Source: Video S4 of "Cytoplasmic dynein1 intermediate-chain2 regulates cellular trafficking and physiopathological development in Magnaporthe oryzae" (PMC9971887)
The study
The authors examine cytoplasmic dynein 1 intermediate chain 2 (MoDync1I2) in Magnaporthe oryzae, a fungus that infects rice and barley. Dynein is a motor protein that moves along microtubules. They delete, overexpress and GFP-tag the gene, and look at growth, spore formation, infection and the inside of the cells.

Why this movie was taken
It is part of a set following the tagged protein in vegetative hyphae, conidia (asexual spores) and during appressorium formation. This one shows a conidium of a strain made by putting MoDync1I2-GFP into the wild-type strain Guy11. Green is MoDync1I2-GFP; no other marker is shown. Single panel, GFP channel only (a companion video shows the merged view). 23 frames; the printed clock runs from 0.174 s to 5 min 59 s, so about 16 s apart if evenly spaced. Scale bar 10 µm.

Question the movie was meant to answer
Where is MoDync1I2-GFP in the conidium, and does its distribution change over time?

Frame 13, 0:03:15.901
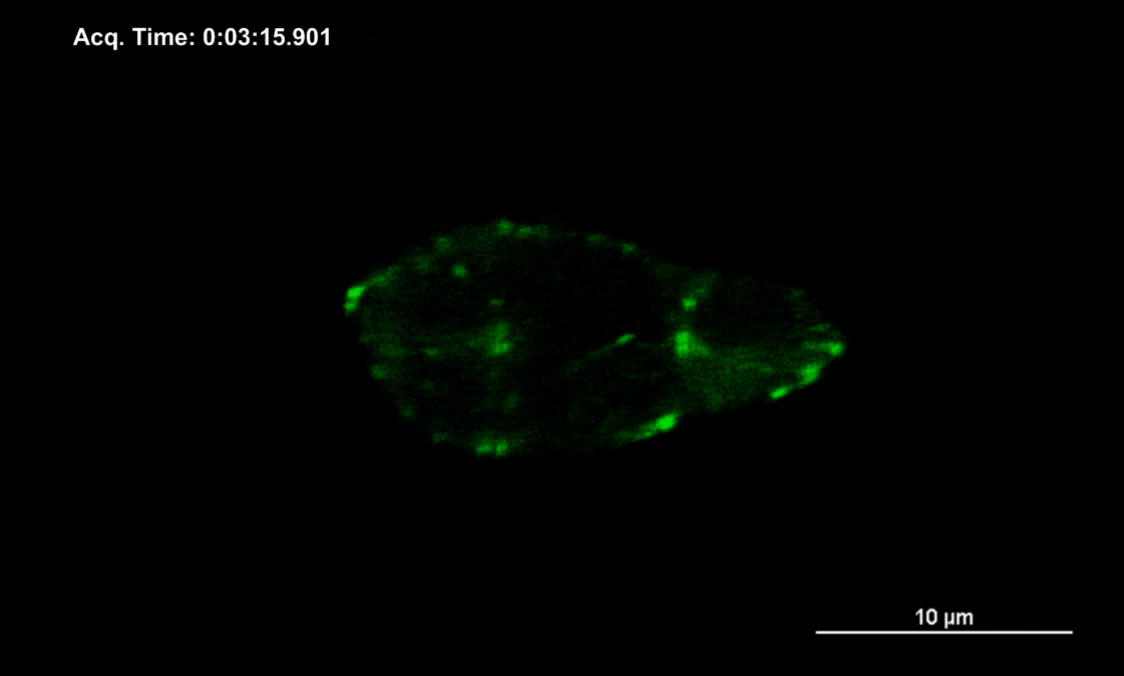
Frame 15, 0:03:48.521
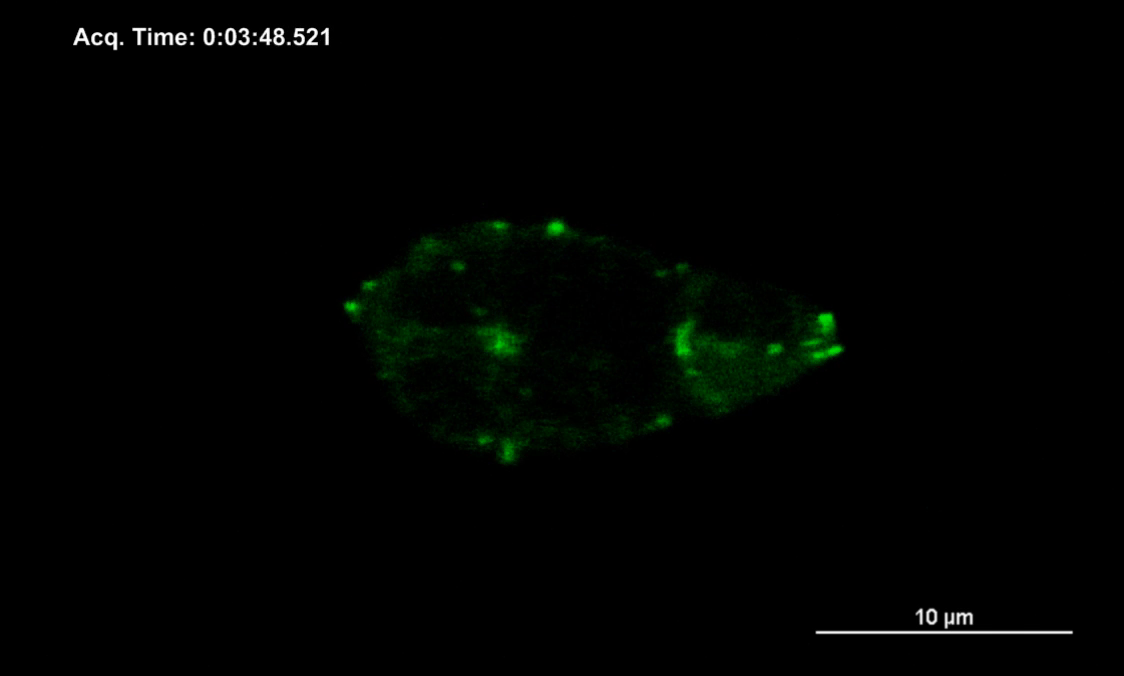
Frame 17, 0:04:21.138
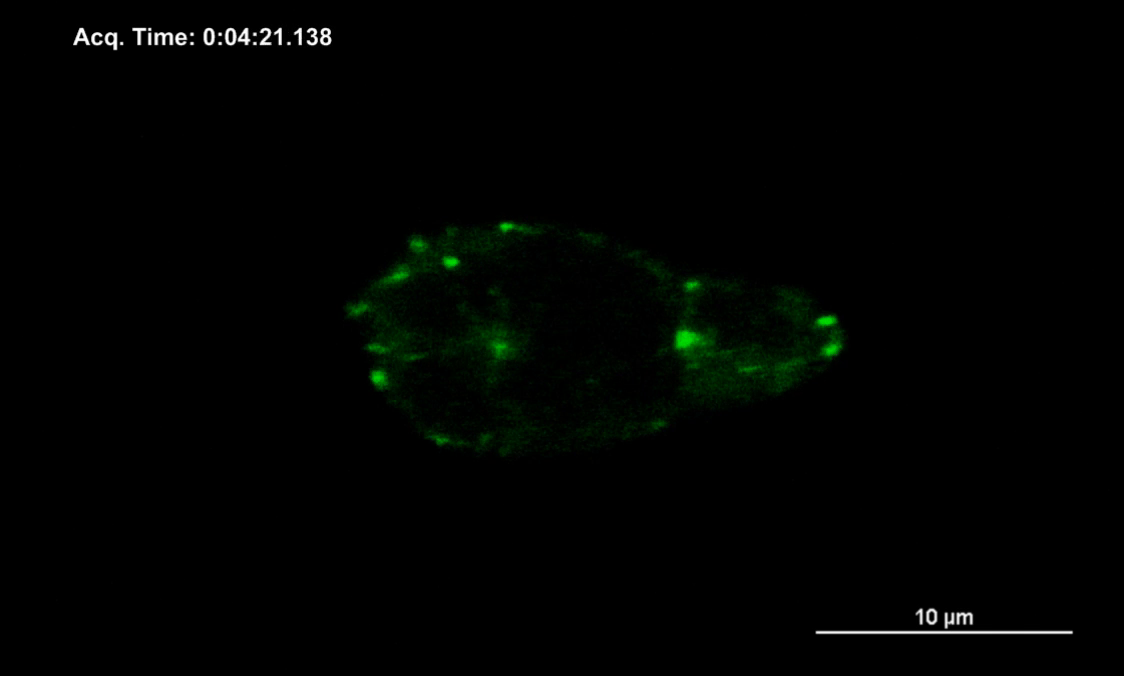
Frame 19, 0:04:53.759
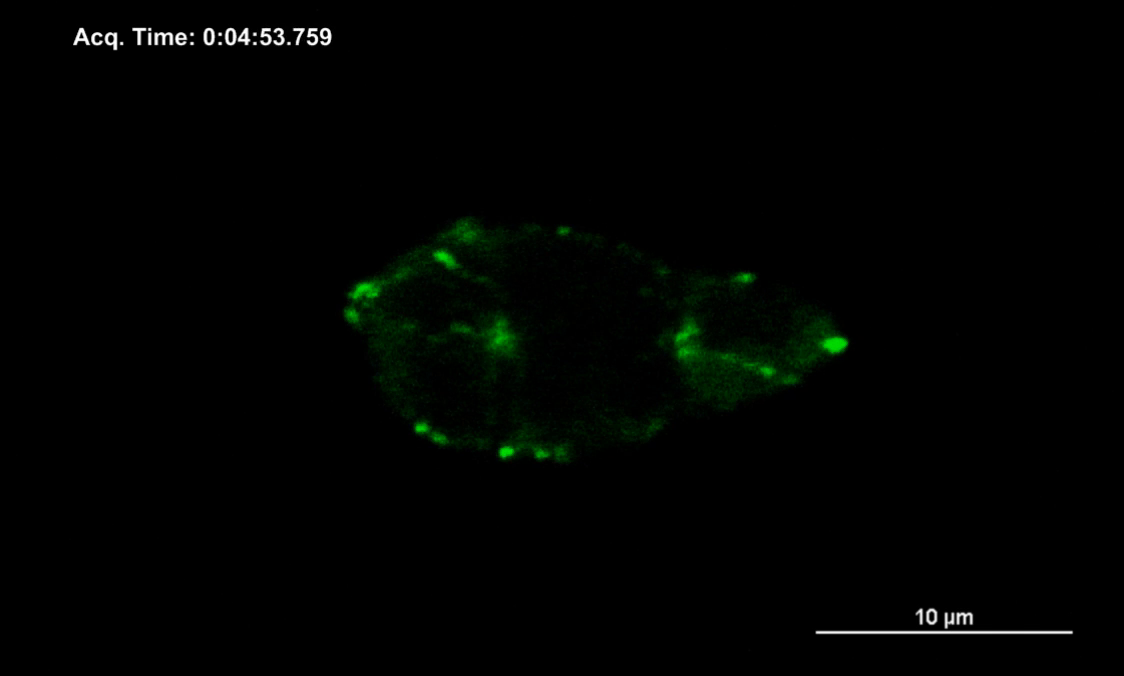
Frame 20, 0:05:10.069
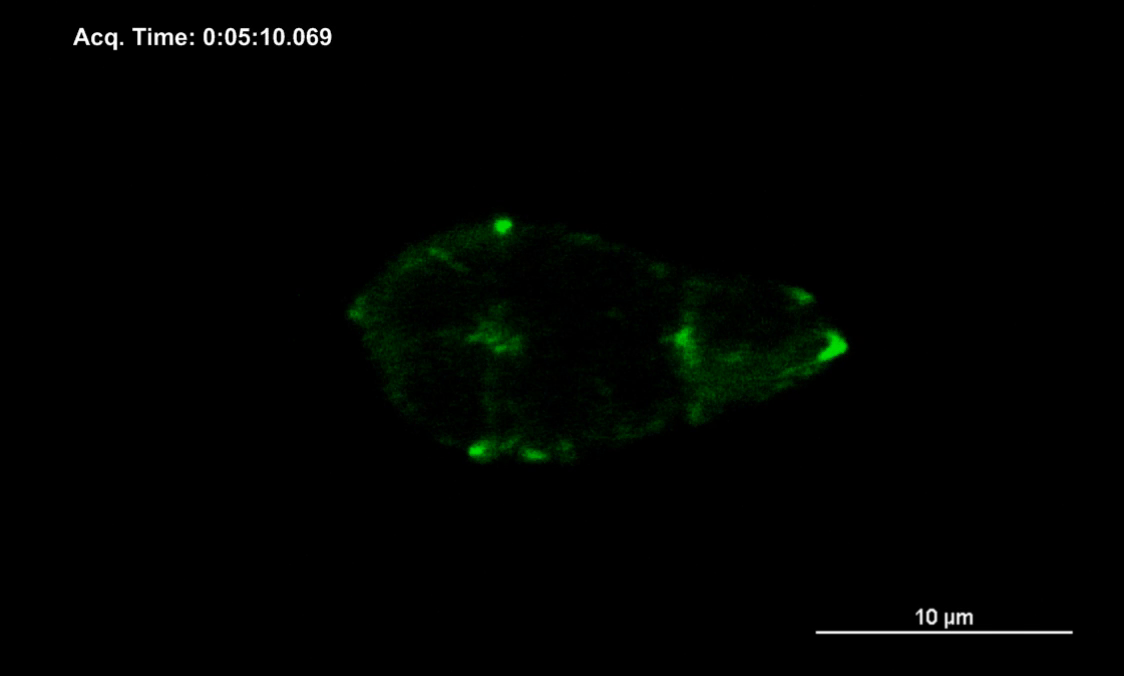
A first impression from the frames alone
A slow internal spot drifts steadily outward, brightens, then becomes a rod. Seen: unlike almost all other spots, one internal spot can be followed from frame 13, although it is dim at frame 14. Its small steps look consistently directed toward the nearby wall and basal pole rather than back and forth, totalling about 0.7 µm by frame 19. It brightens at frames 17-18, stretches into a slanted rod at frame 19 and fades to a streak at frame 20. An internal spot is also present in this region at frames 6 and 12, but continuity is not shown. Inference: a spindle pole body or other slow organelle, gaining dynein before a microtubule attaches or extends, would fit. Slow drift with a microtubule then aligning would suit nuclear positioning.

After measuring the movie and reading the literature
A slow dynein spot beside a spore compartment
In one rice-blast spore, a single bright patch of a motor-protein subunit crept about 0.9 µm outward beside a dark compartment over a minute and a half, brightened, grew a tail and faded; what it sits on was not labelled, so neither a microtubule end nor a nuclear structure is shown.

This is one event in one spore (1 of 1), and the test that would identify it, a tubulin, nuclear or spindle-pole label, is missing from every movie.

The first reader described an internal dynein spot in the basal cell that drifts outward, brightens and becomes a rod, and suggested a spindle pole body or nuclear positioning. The movement is largely there. The spot stands above background in 8 of 8 frames, 13 to 20. It shifts 0.85 µm by frame 19, about 9 nm/s, while the spore, registered on brightfield, hardly moves. Signal rises 2.2-fold from frame 13 to 19 without clipping and falls four-fold in the next frame. Shuffled frame order never gave so long a chain in that region, although the region was chosen afterwards.

Several measurements weaken the description. One of seven steps is backward, at the dimmest frame, and straightness is only marginal (p about 0.05). The spot is near-round in 6 of 8 frames. Background rises as it nears the bright margin. Spots or streaks lie nearby in 5 of the 15 other frames. Slow persistent spots also occur in the germinated-conidium recording but not in the hypha; the brightening-and-rod sequence was not tested there.

The nuclear reading cannot be decided. Over frames 13-19 the neighbouring dark body does not travel with the spot, but it may be a vacuole, not the nucleus. A spindle pole body should persist, and nothing is nearby in 10 of 15 other frames, yet a one-plane movie could lose it. Brightfield texture does change slowly, so organelle movement is not ruled out.

The likeliest alternative, at about even odds, is dynein on a stalled microtubule end. In frames 18-20 a bright head faces outward with a dim tail toward the septum side, and one similar object appears at frame 8. The paper places this fusion at plus ends. Against this, the spot is some 50 times slower than microtubule growth reported in hyphae of this fungus, so stalling must be assumed. A dwell this long fits the slow dynein pool in Ustilago, half-time near 98 s. A slow organelle carrying dynein, or successive ends on one path, remain open.

The source neither tracks nor mentions the event in its text, Figs 2 and 6 or supplement. Fungal dynein comets are well known. What is left is a single unlabelled slow event: real as motion, modest in interest, untested in mechanism.

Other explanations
1. Dynein on a slow endosome or other organelle: about 22%. For: round, small steps, dim start. Against: tail and rod in frames 18-20, fast fading.
2. Several microtubule ends visiting neighbouring points, joined by 16 s sampling: about 13%. For: dim frame 14 with a backward step; 1-4 spots per frame in the box in frames 13-20; spots nearby in 5 of 15 other frames. Against: shuffled frames never give the 8-frame chain, but the shuffle cannot exclude successive ends reusing one path.
3. Spindle pole body or nuclear-envelope site with nuclear positioning (first reader): about 12%. For: one slow internal spot beside a round body; spots nearby at frames 6, 8, 12, 22 and 23 could be the same structure leaving and re-entering focus. Against: no nearby spot in 10 of 15 other frames; large intensity swings; over frames 13-19 the dark body's centroid moved about 2 px left and 3 px down while the spot moved 17 px left and 14 px up, so the body does not travel with it. The dark body may not be the nucleus, so this is not a refutation.
4. Whole-spore drift, focus or display artefact: about 3%.

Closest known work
Nearest, opened: PMC5476193, U. maydis plus-end dynein comets with slow (98 s) and fast (10 s) exchanging pools. Same: long-lived dynein build-up at a plus end. Differs: no slow drift with brightening beside a compartment, not a conidium. All that is left as new is one unlabelled slow event in a conidium.
PMC9971887 (source, opened): same fusion at plus ends and in cytoplasm; no tracking.
PMC9802684 (opened): A. nidulans GFP-dynein comets at hyphal-tip plus ends; minus ends at spindle pole or septum. Differs: hyphae.
PMC10932144 (opened): M. oryzae hyphal microtubules grow about 0.44 µm/s; no dynein imaging.
PMC7889732: requested, not in the open collection, not read; its title, in the reference list of PMC9802684, says activated dynein at the A. nidulans spindle pole body is cell-cycle dependent, which bears on rival 3.

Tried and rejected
GFP-channel registration jittered 1-2 px, so brightfield was used. My first crops missed the spot.
Co-movement: the dark compartment's centroid shifted from about x 447 to 438 px over frames 11-22, the same sense as the spot, but only about 2 px left and 3 px down over frames 13-19, opposite to the spot vertically. Brightfield correlation with frame 1 in the basal cell falls gradually to 0.81 at frame 19 and 0.74 at 23, so slow internal rearrangement does occur and an organelle shift is not excluded by brightfield; the DIC kymograph is only nearly straight.
A continuous track from frame 12 or on to 22-23 was rejected.
My first draft said no such spot occurs outside the track in most frames and called the rise five-fold; on rechecking, 5 of 15 frames have something nearby, and the rise is 2.2-fold from frame 13. Not run: a shuffle test without a chosen box, and a blinded count of head-and-tail objects.

